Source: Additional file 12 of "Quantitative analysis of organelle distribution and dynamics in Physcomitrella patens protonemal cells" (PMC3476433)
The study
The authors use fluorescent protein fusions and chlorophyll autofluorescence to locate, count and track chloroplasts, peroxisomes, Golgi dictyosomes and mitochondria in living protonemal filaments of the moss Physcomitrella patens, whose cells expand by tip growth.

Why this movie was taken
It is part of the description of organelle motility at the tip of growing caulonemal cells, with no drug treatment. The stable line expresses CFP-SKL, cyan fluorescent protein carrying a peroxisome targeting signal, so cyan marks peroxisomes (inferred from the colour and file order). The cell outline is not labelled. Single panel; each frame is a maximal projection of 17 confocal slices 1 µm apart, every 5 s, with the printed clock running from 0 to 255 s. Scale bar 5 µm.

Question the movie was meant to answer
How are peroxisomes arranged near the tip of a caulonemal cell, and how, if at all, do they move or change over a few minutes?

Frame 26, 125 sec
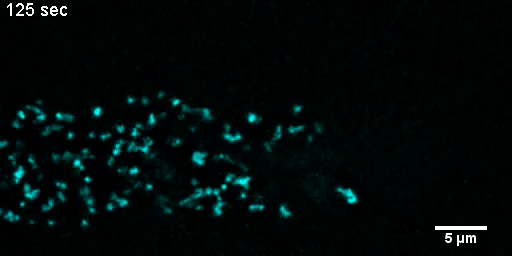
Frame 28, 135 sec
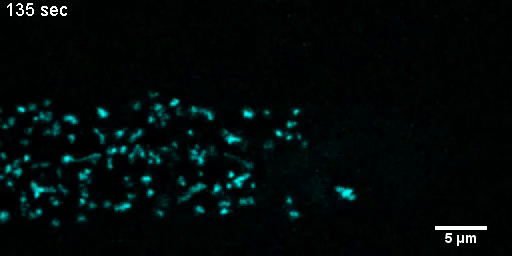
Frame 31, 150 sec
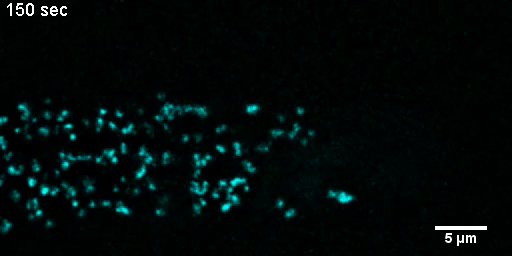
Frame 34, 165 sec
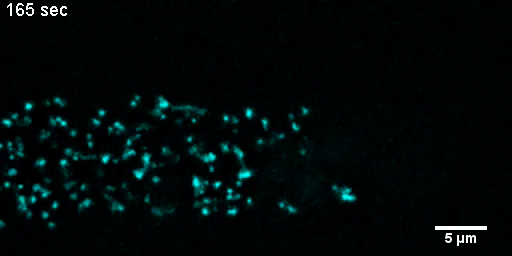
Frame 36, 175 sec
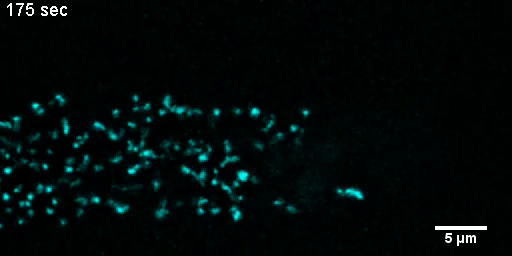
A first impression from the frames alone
A long midline line of peroxisomes and thread lasts about 35 s, much longer than other rows. From 130 to 165 s, bright bodies and thin threads lie end to end near the midline. The line is nearly straight and axial, roughly 8-10 µm long at its fullest (145-160 s). It can be recognised at 130, 135, 145, 150, 160 and 165 s although its beads and gaps change, and it is gone by 170 s. My notes followed only the short thread beside one body and called the 225 s row the longest alignment; this one is at least as long and lasts longer. Constant path with changing contents suggests a transient axial cytoskeletal bundle or a narrow cytoplasmic strand squeezed between chloroplasts or vacuole. Which of these it is remains inference, since nothing but peroxisomes is labelled.

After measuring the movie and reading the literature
Peroxisomes briefly line up between moss chloroplasts
Once, in one moss filament cell, peroxisomes formed a broken line about 9 micrometres long for about 35-40 seconds, mostly inside a chloroplast-free lane that was also open before and after, and no preferred movement along the line was found; what made the line is not known.

This is one event in one cell of one movie. Three tests it needs cannot be run: whether the beads share a depth (only projections exist), whether it repeats (no second peroxisome movie), and whether a cytoskeletal, ER or vacuolar strand lies there (no such label). The cause is therefore untested.

What is seen: peroxisomes near the midline of the subapical cytoplasm form a broken axial line of about 9-10 µm from 130 to 165 s, with a remnant at 170 s. Strip brightness roughly doubles while the band above empties, and 8-11 bodies lie in the strip against 3-8 at all other times. Displacing columns of the image at random equalled the 35-s line score in 2 of 339 surrogates. Length and duration were chosen after seeing the line, so this is moderate evidence.

Against the first reader, rows of 8.2-8.4 µm occur in frames 3, 46 and 52, in two of the eight line frames another row was longer, and a shorter upper-edge row stays well covered for over two minutes. At 5.8 µm the midline row is not the top-scoring line. Only length and duration together stand out. The line is a few nearly stationary bodies with changing threads and beads between.

The supplied file S11 is a raw chloroplast movie with the same clock and frame count. Its chloroplasts match faint CFP haze at zero spatial shift and zero time lag, above all 51 time shifts. I infer the same cell. In the overlay the rear two-thirds of the line runs in a lane with 0-3% chloroplast cover; the front third overlaps a chloroplast.

Several measurements count against a simple squeeze. The lane is open before and after the line, is about 4 µm high against 1.2 µm for the line, and its width does not predict peroxisome spread (r=-0.07). A transport track also fits poorly: 45 links show as much movement across as along, no net drift and slightly shorter steps, though without a positive control. A static tether remains possible.

My best reading, at about one in two, is temporary crowding of jostling peroxisomes and short tubules in an available lane. The source paper reports filament-like peroxisomes, closeness to chloroplasts and slow low-persistency motion, with still overlays in Figure 2. I saw no transient line there. The nearest outside paper opened shows Arabidopsis peroxisomes in ER-lined channels. What is left as new is modest: one transient alignment and an apparently matched chloroplast channel.

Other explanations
Narrow cytoplasmic, ER or other static strand, about 0.2. For: the line is narrower than the lane, with space beside it empty of both labels; Arabidopsis tubular peroxisomes lie in ER-lined channels (PMC3721060). Against: no membrane or vacuole label; peroxisomes occupy the neighbouring space before and after.
Projection coincidence of bodies at different depths, about 0.15. For: maximum projection of 17 slices; baseline strip coverage often 0.5; line length and duration picked post hoc. Against: 2 of 339 surrogates reach the score, and threads span parts of the line. Depth not testable.
Cytoskeletal bundle used as a transport track, about 0.1. For: straight, axial, lasts about 35-40 s, beads change; actin is dynamic in these cells (PMC2684639). Against: 45 links show |dx| 2.04 and |dy| 2.22 px per 5 s, net dx -0.04, ratio 0.92 against null median 1.03; step 0.33 against 0.39 µm elsewhere. Lifeact longitudinal fibres are described as cortical and mostly absent from the cell centre, in a chloronemal cell. The motion test had no axial-mover positive control, so it weakens but does not exclude this.
One elongated or dividing peroxisome, under 0.05: gaps and bodies rearrange every 5 s.

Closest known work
PMC3476433 (source; opened in long passages): nearest. Same cell type, filament-like peroxisomes, chloroplast proximity, slow non-persistent motion. Left as new: one transient line in a chloroplast-free lane, by overlaying two supplied movies.
PMC3721060 (opened in passages): nearest outside the source. Arabidopsis tubular peroxisomes in ER-lined channels and drawn into ER strands; different species, ER labelled, no row between chloroplasts seen in those passages.
PMC4738463 (opened in passages): Physcomitrella pex11 mutant; says dividing peroxisomes can look like beads on a string; no motile axial row seen there.
PMC2684639 (opened in passages): Lifeact in moss protonemata; longitudinal cortical actin and cages round chloroplasts; no peroxisomes.
PMC9632854 (opened in passages): peroxisome-chloroplast distances in Arabidopsis; no chains.
PMC3402901 (opened in passages): review citing peroxisome pausing at cortical microtubules; bears on a static tether.
PMC8990311 (title and abstract only): ER as mediator of organelle behaviour.

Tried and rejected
A check printed nothing and is not used; checks replaced it. Zero-shift correlation of bright peroxisomes with chloroplasts was flat and did not register the movies; registration rests on the faint haze. A squeeze by a narrowing lane was not supported (r=-0.07), though median lane widths are noisy because some columns have no chloroplast below. Strip CFP against chloroplast occupancy: r=-0.14. Axial transport not found, limited by 45 links, 5 s sampling, nearest-neighbour linking and no positive control. Depth and repetition could not be tested.

